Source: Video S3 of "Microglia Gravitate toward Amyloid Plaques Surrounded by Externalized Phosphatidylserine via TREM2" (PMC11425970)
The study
The authors use human iPSC-derived microglia, neurons and brain organoids, plus an Alzheimer's mouse model, to test whether phosphatidylserine (PtdSer, an "eat-me" lipid) and the receptor TREM2 affect how microglia handle amyloid-beta (Aβ).

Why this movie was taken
It follows iPSC-derived microglia cultured without neurons (probably the APOE3 line; not stated for this movie). They were given 2 µM oligomeric Aβ tagged with pHrodo for 30 min; then, just before recording, 1 µg/ml PtdSer and the PtdSer dye PSVue were added. Fluorescence is overlaid on transmitted light. Yellow/orange: pHrodo-Aβ (pHrodo brightens in acidic compartments, so it reports uptake). Green: PSVue, marking PtdSer; the pale green background is not signal. One field is shown; the closing part shows an enlarged circular view with an arrow and label. Printed total length 05:56:52, interval 00:03:30 (h:min:s). No scale bar is visible in the frames checked.

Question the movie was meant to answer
Where and when do the PtdSer and Aβ signals appear in the microglia, and how do the two relate in time and position?

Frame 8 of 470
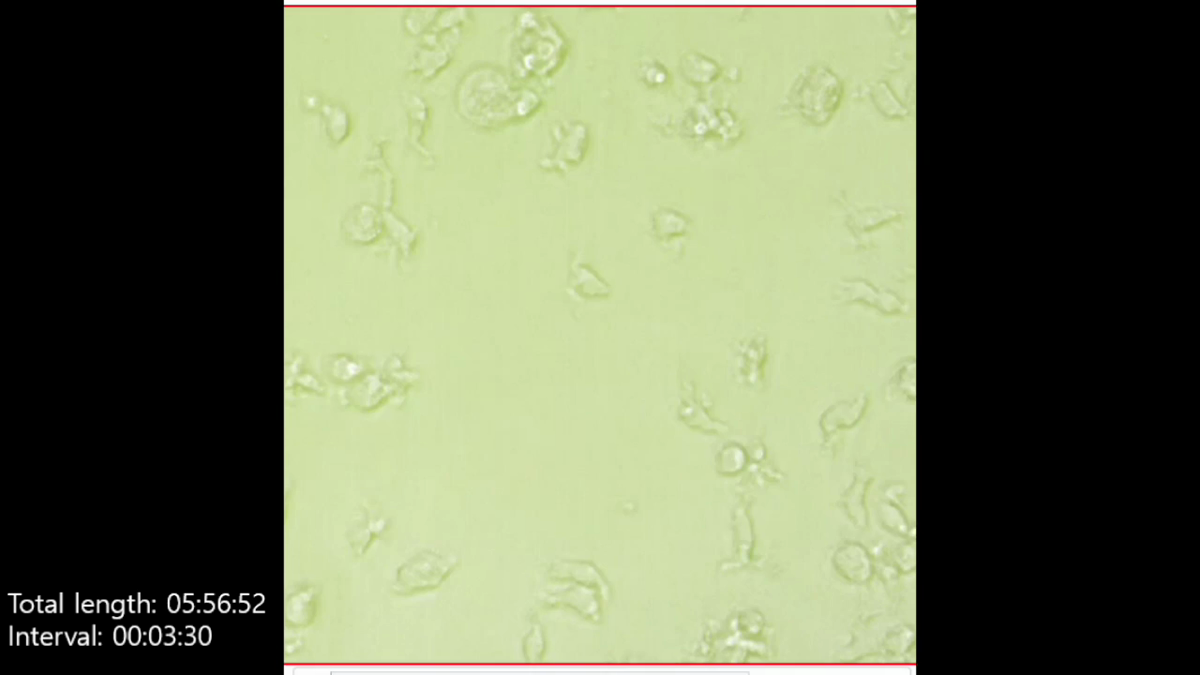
These are human iPSC-derived microglia, the brain's resident phagocytes, kept without neurons, so any lipid or peptide they handle comes from the medium, from one another or from dying neighbours. From other work, microglia bind oligomeric Aβ through surface receptors, internalise it and deliver it to endosomes that acidify as they mature into lysosomes; pHrodo-Aβ should brighten along that route. PtdSer normally stays on the inner leaflet of the plasma membrane, and when exposed it acts as an "eat-me" signal that TREM2, among other receptors, can recognise. Here PtdSer is added after the Aβ, so PSVue could report added lipid bound to or taken up by cells, or the cells' own exposed PtdSer; the dye alone cannot separate these.

At the start the microglia are sparse and varied: some are elongated or polarised with short processes and ruffled edges, as in surveying or migrating cells, while others are round or gathered in small clusters. The round ones may be weakly attached, activated or dying; one frame cannot tell. Neither reporter stands out in any cell, despite the 30 min Aβ exposure. Probably too little Aβ has reached acidic compartments to be visible, and PtdSer labelling is still below detection, although weak signal could be lost in the overlay.

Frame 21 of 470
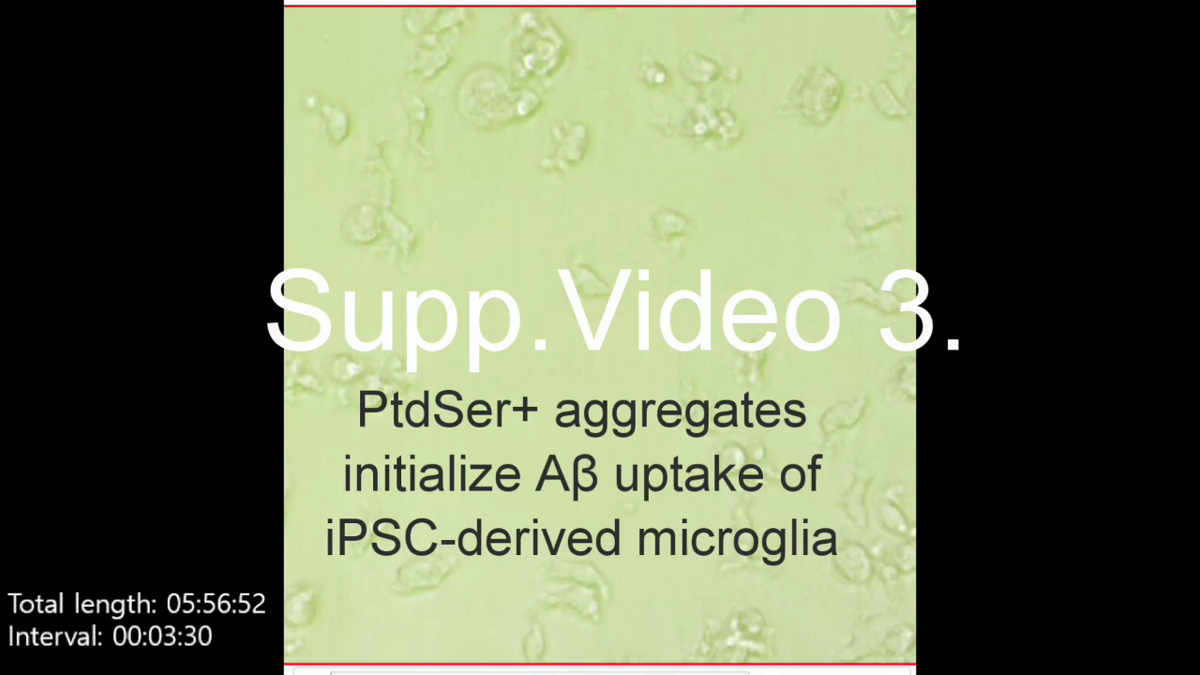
The microglia show no change here: every cell keeps its outline, processes and neighbours, and neither pHrodo-Aβ nor PSVue stands out. Living microglia normally remodel their ruffles within minutes, so the picture is probably one time point held under the title, and the stillness says nothing about how active the cells are.

The title gives the authors' interpretation, that PtdSer-positive aggregates start Aβ uptake, but nothing seen so far tests it. If it is right, PSVue-positive material should appear on or in a microglial cell first, with pHrodo-Aβ brightening later in the same cell, ideally at the same spot. Even that order would not prove cause. Aβ was given 30 min before the PtdSer, so some may already have been internalised, and pHrodo brightens only as the compartment acidifies, which can lag behind entry.

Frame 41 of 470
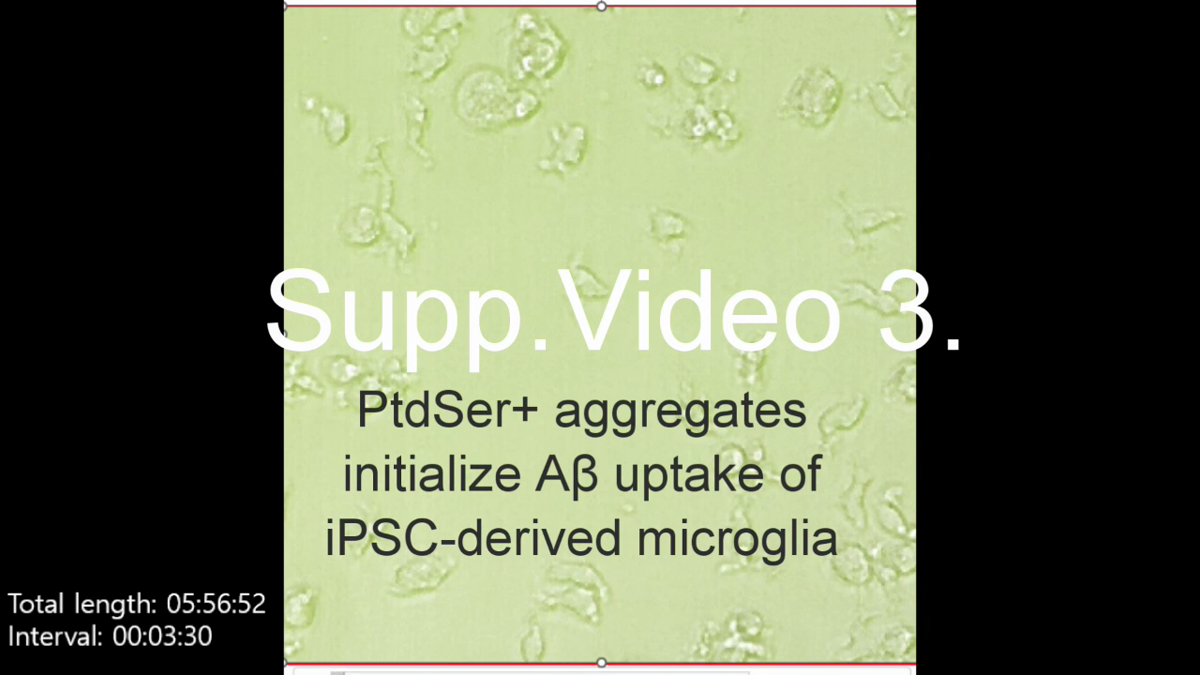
The microglia remain at essentially the same early stage, with no sign yet that Aβ handling has become detectable. Each cell keeps its place and general shape, including the large round cell touching its smaller neighbour and the granular cluster nearby. The processes and ruffled margins look crisper, and a few edges differ slightly, but this comes with an overall sharpening of the picture, so it cannot be read as ruffling. Little or no experimental time has probably passed.

Neither pHrodo-Aβ nor PSVue stands out, even on the round or clustered cells, where exposed PtdSer would be plausible if some were dying. That gives no support for widespread PtdSer exposure at the start, but does not rule out weak labelling. Likewise, dark pHrodo does not exclude Aβ bound at the surface or held in endosomes that have yet to acidify. These cells therefore serve as the baseline for judging which signal comes first.

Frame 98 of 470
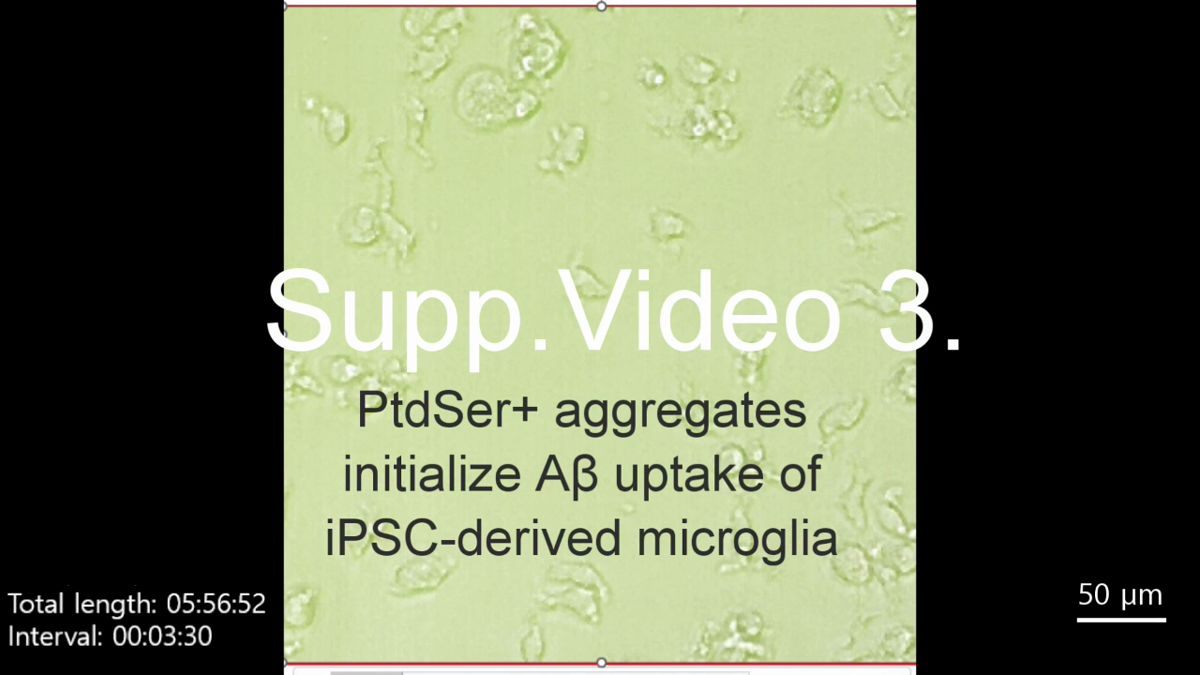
The microglia show no biological change over this interval: every cell keeps its outline and contacts, and neither pHrodo-Aβ nor PSVue rises above the background. Cells that ruffle and crawl would not hold identical edges across several 3.5 min intervals, so this is most likely still the same starting state and not a delay in uptake.

The 50 µm scale bar now shown, if it applies to this view, lets the cells be sized. Many of the elongated cells are roughly 30–35 µm long, plausible for cultured microglia. The large round cell is about 30 µm across, which argues against it being a shrunken apoptotic cell; it is more likely spread, vacuolated or swollen, although swelling also occurs in lytic death. The bright beads in the granular cluster are less than 10 µm each, so they could be blebs, fragments or small rounded cells. If they are apoptotic remains, PSVue should mark them early, so the cluster is worth watching.

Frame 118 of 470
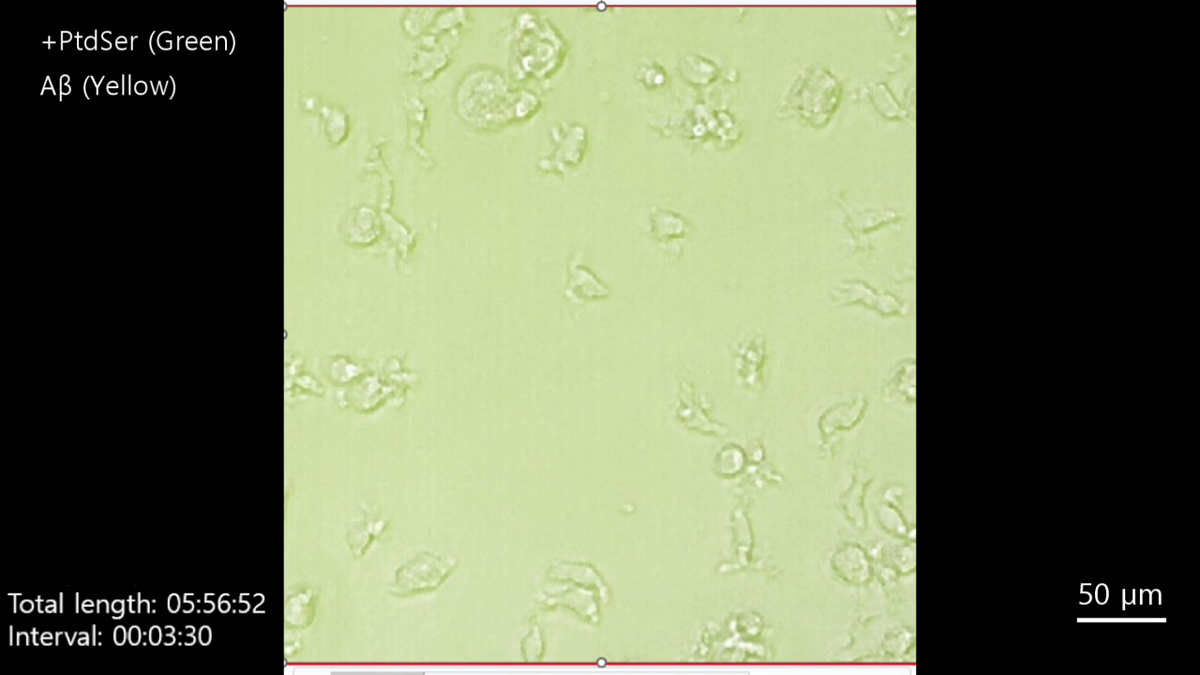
The microglia still show no change: every cell keeps its outline and contacts, so this is most likely the same held starting state, and the stillness is not evidence of inactive cells.

With the title gone, the centre of the culture can be checked too, and neither PSVue nor pHrodo-Aβ stands out there. That includes a smooth, round cell roughly 17 µm across, touching a beaded, branched neighbour. The round cell could be loosely attached or dying, and the pair could be an early phagocytic contact, but a still image cannot show engulfment.

The open ground between cells holds no obvious PSVue-positive aggregates, only an unlabelled speck a few micrometres wide that could be debris. If PtdSer-rich aggregates do start uptake, they probably have yet to settle, form or gather enough dye to be seen. Whether they first appear free in the medium or on a cell will help separate capture of added lipid from PtdSer exposed by the cells themselves.

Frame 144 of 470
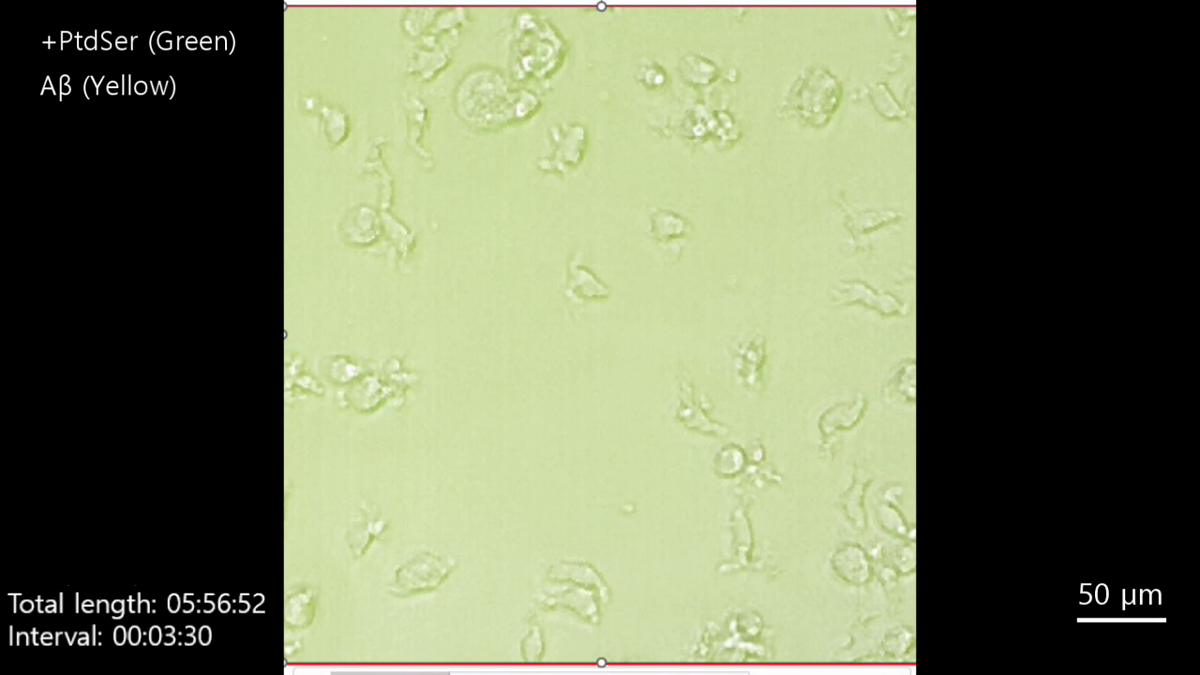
The microglia still show no biological change. Even the fine processes and ruffled margins, which living microglia normally remodel within minutes, keep the same outline, as do the smooth round cell and its beaded, branched neighbour. A thin bar below the field lengthens slightly, as if playback were advancing, but with cell edges this fixed, little or no experimental time has probably passed.

The round cell and its neighbour move neither closer together nor apart, and no cup forms around the round cell, so nothing yet supports reading their contact as engulfment. The few-micrometre speck on the open ground also stays in place, with no cell reaching toward it and no PSVue label. Neither PSVue nor pHrodo-Aβ stands out in any cell, so the order of PtdSer appearance and Aβ acidification remains untested.

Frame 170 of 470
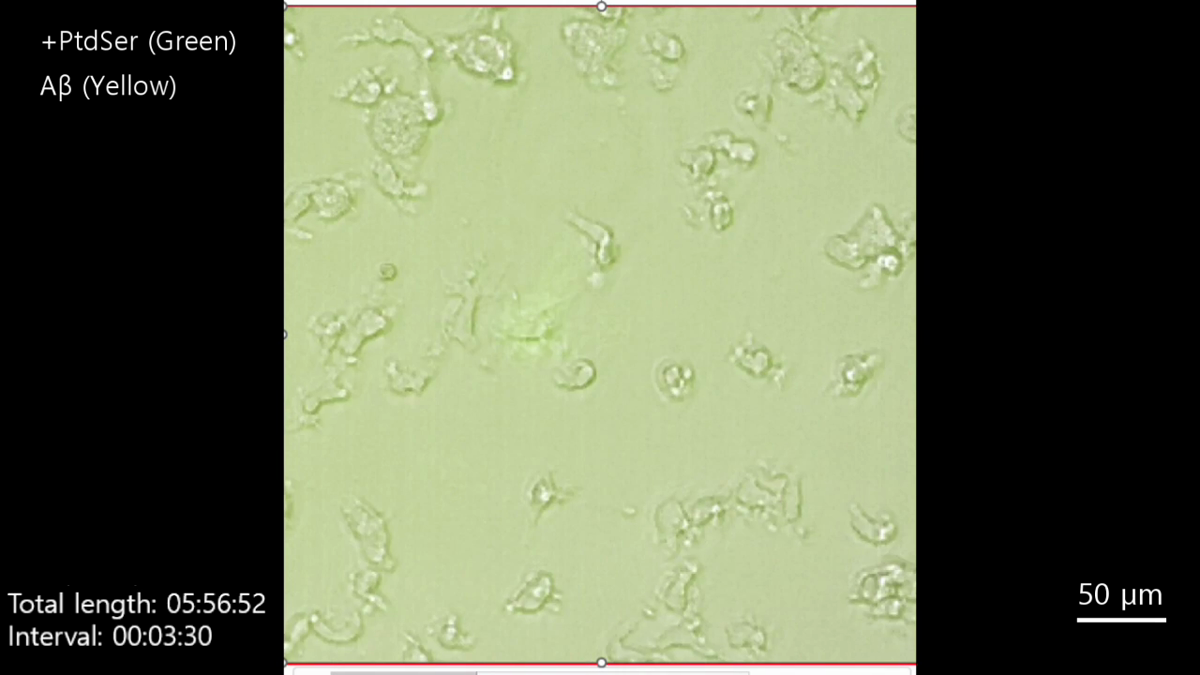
PtdSer-positive material now appears in the culture, before any visible pHrodo-Aβ signal. PSVue marks a diffuse, wispy patch roughly 40–70 µm across, on ground that was bare before. Microglia touch its edge, then one overlaps its centre, and later cells lie within or beside it. The patch changes shape but stays in place while the cells around it rearrange, so much of it is probably extracellular lipid aggregate caught on the substrate or on cells. A thinly spread or ruptured cell exposing its own PtdSer remains possible.

The microglia are clearly motile: nearly all have moved or changed shape, while the unlabelled speck stays put, so the field itself has not shifted. This happens in jumps between held pictures, so speed and individual tracks cannot be read. Other cells, including round and clustered ones, remain unlabelled, arguing against widespread PtdSer exposure. Contact with the patch suggests sampling, perhaps through TREM2, but neither engulfment nor Aβ acidification is visible yet.

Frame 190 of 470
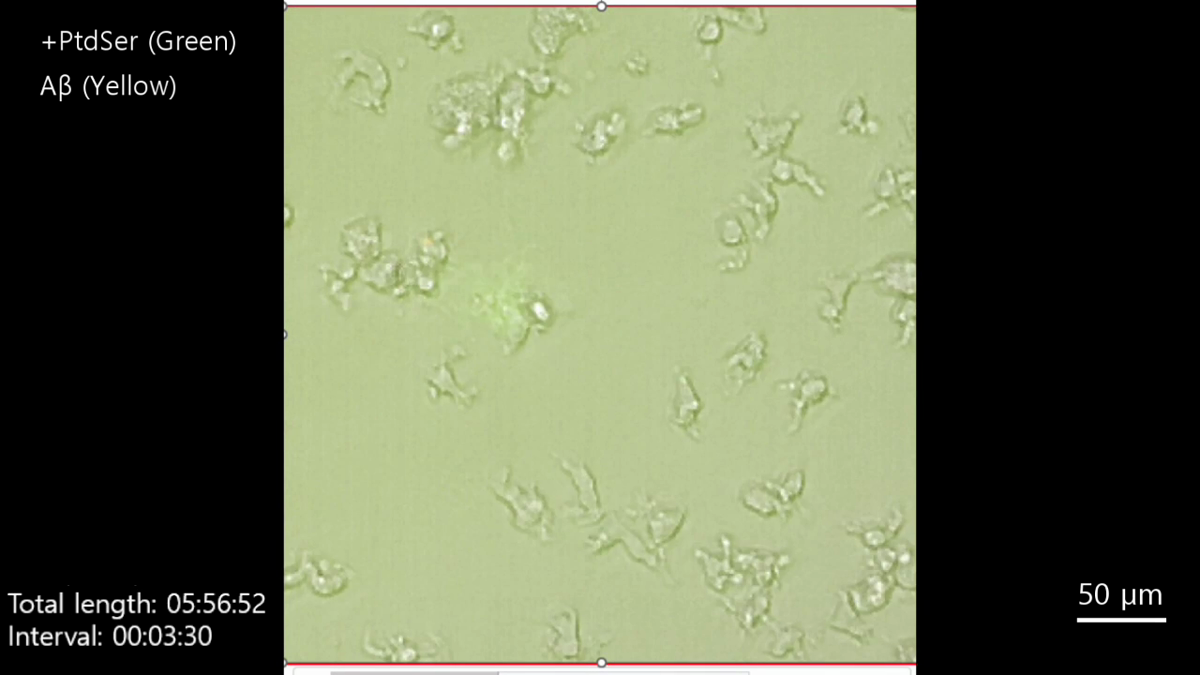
Motile microglia keep visiting the PtdSer-rich patch, and it now shifts toward a nearby cluster of them. The patch holds its place while a ruffled cell overlaps one side and two elongated cells then touch its edge. In the latest rearrangement, when one compact cell with a bright, refractile body sits against it, its centre moves roughly 25 µm toward the cluster, although the field itself has not drifted. The lipid is therefore not firmly anchored; cells are probably pulling it, though material belonging to a spread or ruptured cell could move too. PSVue stays diffuse and granular, no cup closes and no labelled piece is clearly carried off.

A pHrodo-Aβ spot about 6 µm wide now stands out in a cell of that cluster, roughly 15–20 µm from the patch's edge. Some Aβ has thus reached an acidic compartment, after PSVue appeared but outside the PtdSer-rich area, so a local link is unproven.

The unlabelled speck on open ground disappears where microglia arrive, so it may be covered, displaced or engulfed.

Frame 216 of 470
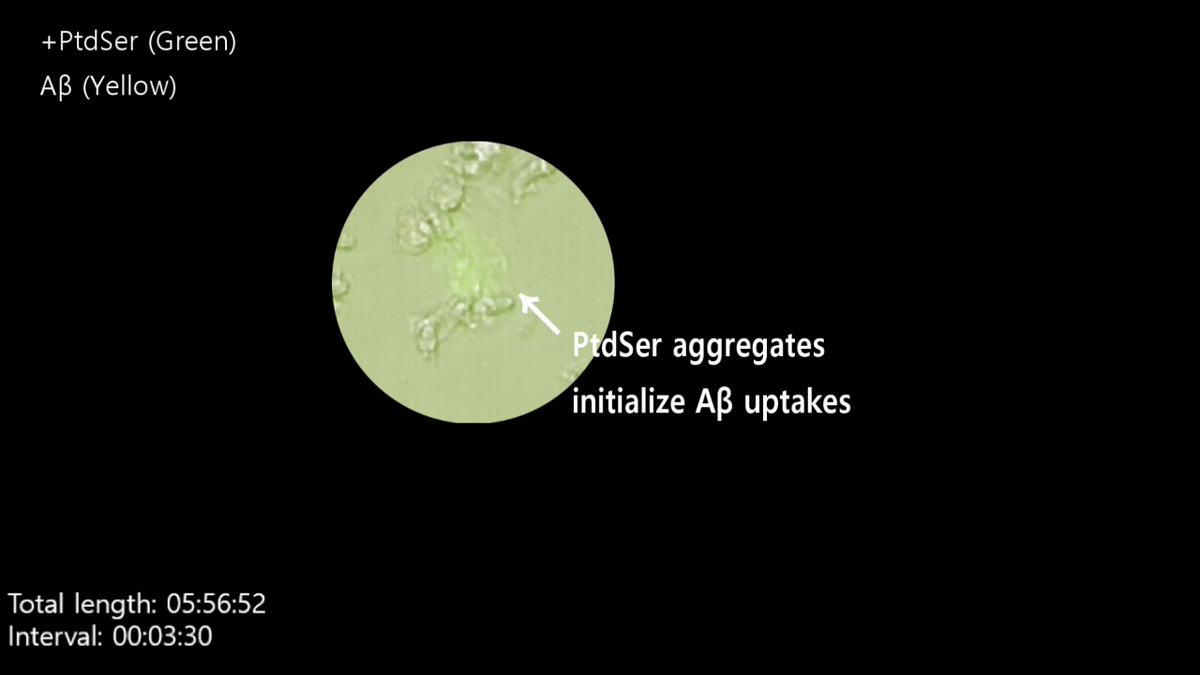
Microglia are gathering around the PtdSer-rich material, and acidified Aβ becomes clear in a cell that touches it. As the neighbouring cluster meets the patch, a pHrodo-Aβ spot 7–10 µm wide brightens in the cell at their border. In later rearrangements the compact spot gives way to a faint, diffuse tint in rounded cells at the same flank; its vesicles may have dispersed, or that cell may have moved on. Fainter tint also shows in a separate cluster roughly 230–250 µm away, so Aβ is starting to acidify without contact with this aggregate as well.

Ruffled cells crowd one side of the patch, and in the latest view a chain of elongated cells lies along the opposite side. PSVue becomes denser and streakier, and its total signal is also higher than before, so more lipid or dye has probably bound rather than the same material only being drawn together. The patch moves about 25 µm further while the field stays still, which supports cells dragging it.

PtdSer accumulation came first, as the authors' label proposes. Aβ was given before the lipid, however, so this order does not show that the aggregate initiated its uptake.

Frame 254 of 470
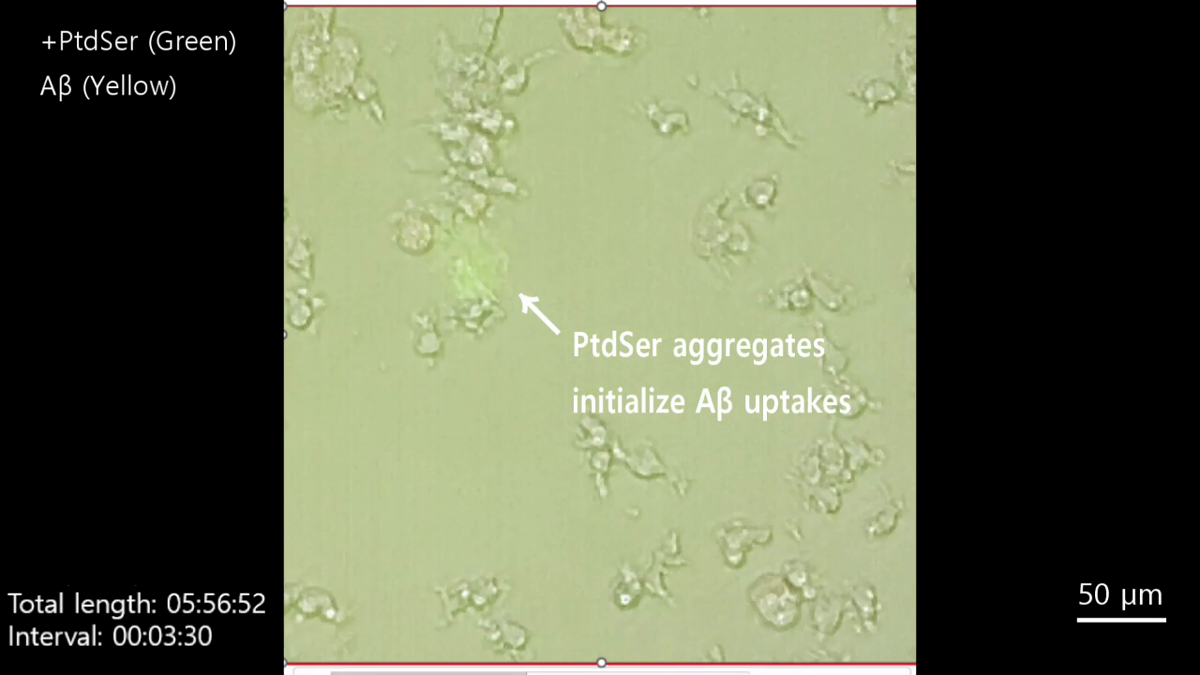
Microglia are now massing on one side of the PtdSer-rich material. Cells that were loosely grouped there are packed into a column roughly 100 µm long that ends at the patch, while the chain along the opposite edge has contracted into a compact, ruffled cell still in contact and another just beyond it. This could be recruitment by lipid or by signals from cells already touching it, but microglia also cluster far from any PSVue label, so general aggregation explains it too. The patch keeps its place and approximate size as nearly every cell rearranges, which supports extracellular material held locally, and no labelled piece visibly leaves.

A round, granular cell beside the patch carries faint but measurable pHrodo-Aβ over most of its body, as expected if Aβ sits in many weakly acidic or lightly loaded endosomes. A large round cell about 250 µm away carries a similar or larger total signal, so Aβ acidification does not require contact with this aggregate. Aβ taken up before the PtdSer was added could account for both.

